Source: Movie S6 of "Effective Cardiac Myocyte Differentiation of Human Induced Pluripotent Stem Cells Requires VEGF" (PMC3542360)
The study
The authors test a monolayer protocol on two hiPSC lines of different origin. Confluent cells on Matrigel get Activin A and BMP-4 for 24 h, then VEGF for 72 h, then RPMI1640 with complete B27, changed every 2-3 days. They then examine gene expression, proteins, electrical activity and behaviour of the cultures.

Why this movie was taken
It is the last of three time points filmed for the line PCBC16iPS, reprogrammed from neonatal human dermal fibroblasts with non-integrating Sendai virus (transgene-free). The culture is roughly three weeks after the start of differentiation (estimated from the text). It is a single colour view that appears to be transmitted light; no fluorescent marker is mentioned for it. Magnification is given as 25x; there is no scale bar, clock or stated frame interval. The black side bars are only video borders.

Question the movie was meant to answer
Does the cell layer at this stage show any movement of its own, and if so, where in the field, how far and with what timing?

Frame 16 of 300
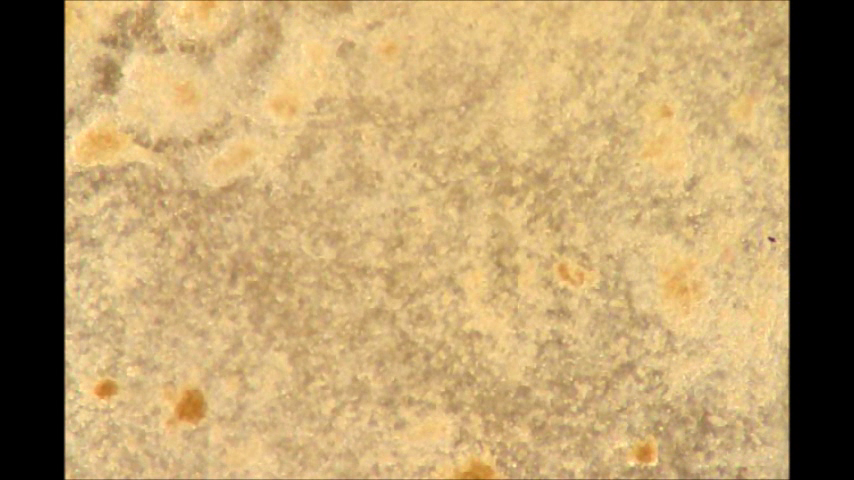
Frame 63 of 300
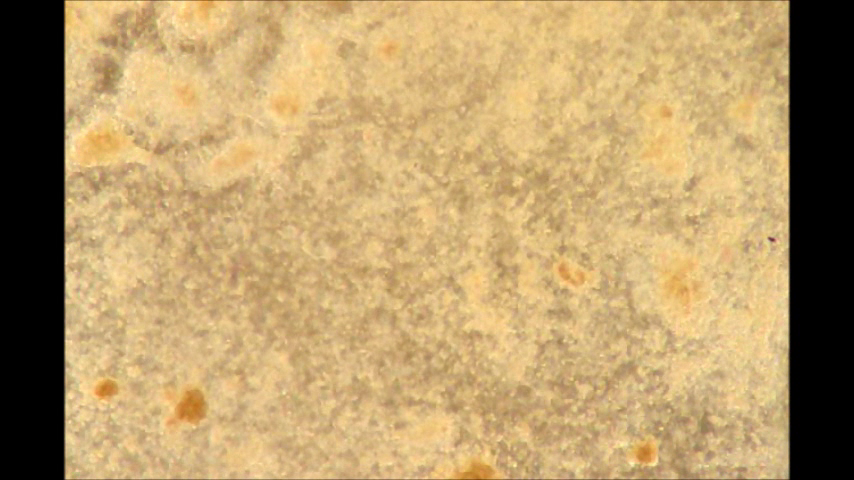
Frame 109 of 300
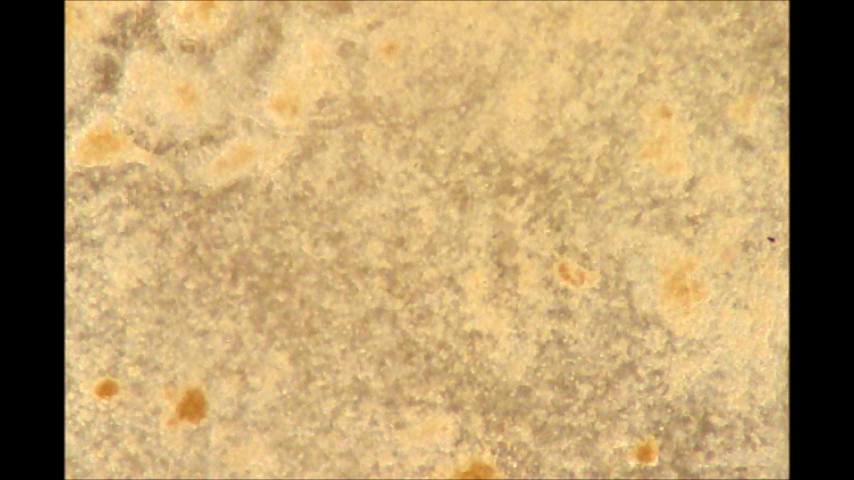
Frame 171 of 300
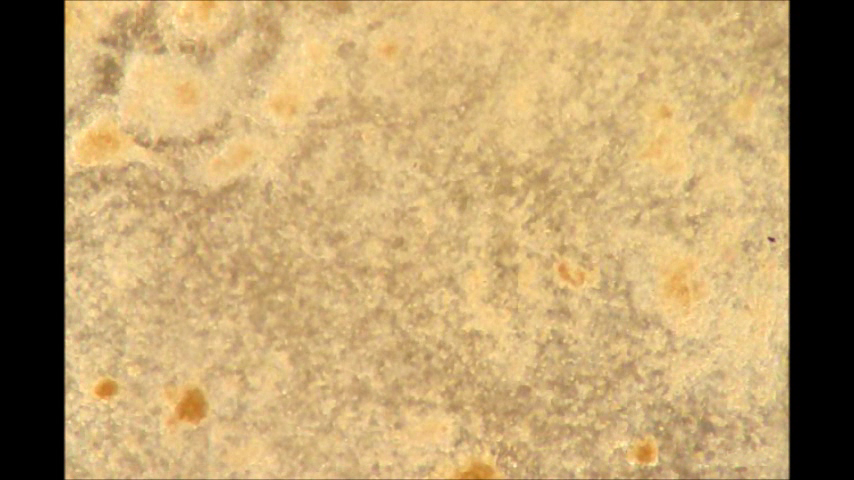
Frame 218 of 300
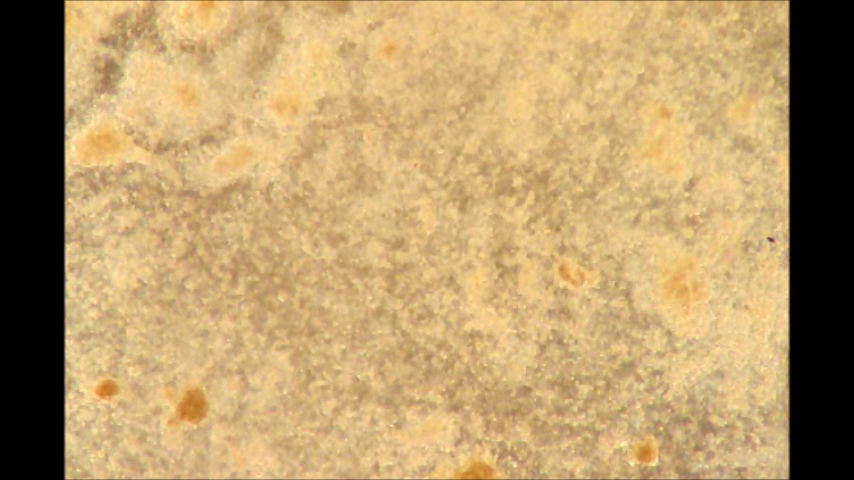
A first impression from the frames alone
Mound breaks the spatial order: nearer the leading side, yet it contracts last and always at a similar late phase. Seen: the sheet's delay grows from the dense clumps to the curved clump to the tissue beyond. The mound lies closer to the dense clumps than the far tissue does, yet each of its five contractions starts roughly 5-7 frames after the curved clump's peak, as the sheet nears rest. Inference: the repeated phase suggests that the sheet influences its timing, but simple spread over distance would make it early. Possible causes are a slow or winding conducting path into the mound, a long delay where a few cells must excite a large mass, or triggering by mechanical stretch as the sheet recoils. Established knowledge: a small source facing a large mass of tissue can cause conduction delay or block, and stretch can excite cardiomyocytes.

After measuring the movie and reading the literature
Heart-cell mound beats late, on few sheet beats
In two films of one line of lab-grown heart cells, a mound beside a fast-beating sheet contracted only on every third to sixth sheet beat, each time at nearly the same late moment, so the sheet seems to set its timing, by a route the films cannot show.

What the films cannot show should come first. There is no voltage or calcium record at the mound, no blebbistatin and no cut between the tissues, so the route by which sheet and mound interact is untested.

What they do show is clear. The sheet in S6 beats every 15.56 frames with an interval SD of 0.05. Its contraction peaks first at lower left, about two frames later at the curved clump and about two more at upper right; tissue beside the mound peaks early. Spread by distance alone would make the mound early. Instead all five of its contractions start 7.8-9.9 frames after the central sheet's half-rise, some 5-7 frames after the curved clump's peak. Displacement converges on the mound, so it contracts itself. The observation is confirmed.

The reader's note omits the skipping. The mound's intervals are 3.91, 5.94, 4.07 and 4.02 sheet periods; 14 sheet beats between its first and last contraction draw none. It is not simply the last place each wave reaches.

S6 alone leaves some room for luck: a mound pacemaker near 62 frames with one odd interval matches 8% of the time. S5, the same line five days earlier, narrows it: 2.99, 4.98 and 5.01 periods, four of four onsets about 8 frames after the sheet. All seven intervals lie within 0.09 of whole numbers (p about 2e-6), at four mound sites and two thresholds in each movie. Both films may show the same patch, so this could be one mound seen twice. S1-S4 have no comparable pair of tissues.

The sheet therefore probably influences the mound's timing. Weak electrical coupling, with most impulses failing to enter or a slow pacemaker being nudged, fits best but is inference. Stretch is less favoured and not excluded: pull is no greater before triggering beats in S6, and the S5 interior hardly moves, yet at one S5 border site two of four triggering beats slightly exceeded all silent ones. The lag wanders by two frames in S6, and phase alone could be read as early for the next beat. No starting point inside the mound was resolved.

The source text and Figs 3, 5, 6 and 7 give no ratios, delays or maps. The nearest opened paper finds 2:1 to 4:1 entrainment with steady delay in hiPSC tissue grafted on rabbit heart; paced spheroids also lock. What remains new is a spontaneous example within one culture. Voltage imaging with blebbistatin would separate stretch from electrical routes.

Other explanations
1. Stretch triggering, 0.3. For: in S6 the mound's lower edge is pulled outward about 0.8 px each beat, greatest 3-4 frames before mound onset time; in S5 two of four triggering beats gave slightly more border motion (1.90, 1.92 px) than all nine silent ones (1.37-1.86) at one of four sites, and one of four did at another (2.15 against 2.09). Against: S6 outward position before triggering beats (2.21-2.41 px) overlaps silent ones (1.83-2.44); at the other two S5 sites there is no excess; S5 interior motion is small. Border stretch is not excluded.

2. Independent mound pacemaker with coincidental phases, 0.05. In S6 alone, a period near 62 frames with one arbitrary interval gives p = 0.08, which does not exclude it. S5 at another ratio makes it unlikely.

3. Passive drag or tracking artefact, below 0.02. Convergent displacement and 14 skipped beats in S6, 10 in S5, with no comparable motion.

4. Early electrical activation with late shortening, 0.1. Would not by itself explain skipping; not testable here and compatible with the main account.

5. 'Late' is 'early for the next beat'. Phase cannot separate a lag of about 8-9 frames from a lead of 7-9. Between movies the lag changes less (8.1 to 8.9) than the lead (9.1 to 6.7), but reference sites and thresholds differ; only mildly favours lag.

Winding path against source-sink delay: no initiation site resolved, so undecided.

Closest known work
Nearest, PMC12477673 (opened): small hiPSC-CM tissues grafted in rabbit heart are intermittently entrained at 2:1 to 4:1 with near-constant delay (89 +/- 50 ms); the ratio can change from beat to beat; entrainment was commoner when the heart contracted; modelling favours field-effect coupling. Same: slow human tissue locked N:1 to fast muscle at a steady delay. Left as new: it arises spontaneously within one hiPSC culture, at ratios up to 6, with a mound lagging a sheet wave it lies near the start of.

PMC12900431 (opened): paced hiPSC-CM spheroids show N:M locking and phase resetting; a modulated parasystole model includes conduction delay. Differs: external pacing.

Abstract only: PMC6610482 (narrow-to-wide geometry and cell mixing impair conduction); PMC8178324 (cluster synchronisation); PMC9541716 (active force and stretch in murine cultures).

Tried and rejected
Lucas-Kanade displacement to the median frame was noisy for 10-15 px motions; replaced by NCC tracking. Checks failed on a missing file and were rerun as 17 and 18; a check stopped after printing beat times. Initiation-site map inside the mound: nothing consistent at this frame rate. Graded-stretch test: negative in S6, mixed and weak in S5. Absolute times were not used because no frame interval is stated. The first report gave 12 skipped beats in S6; the count is 14.

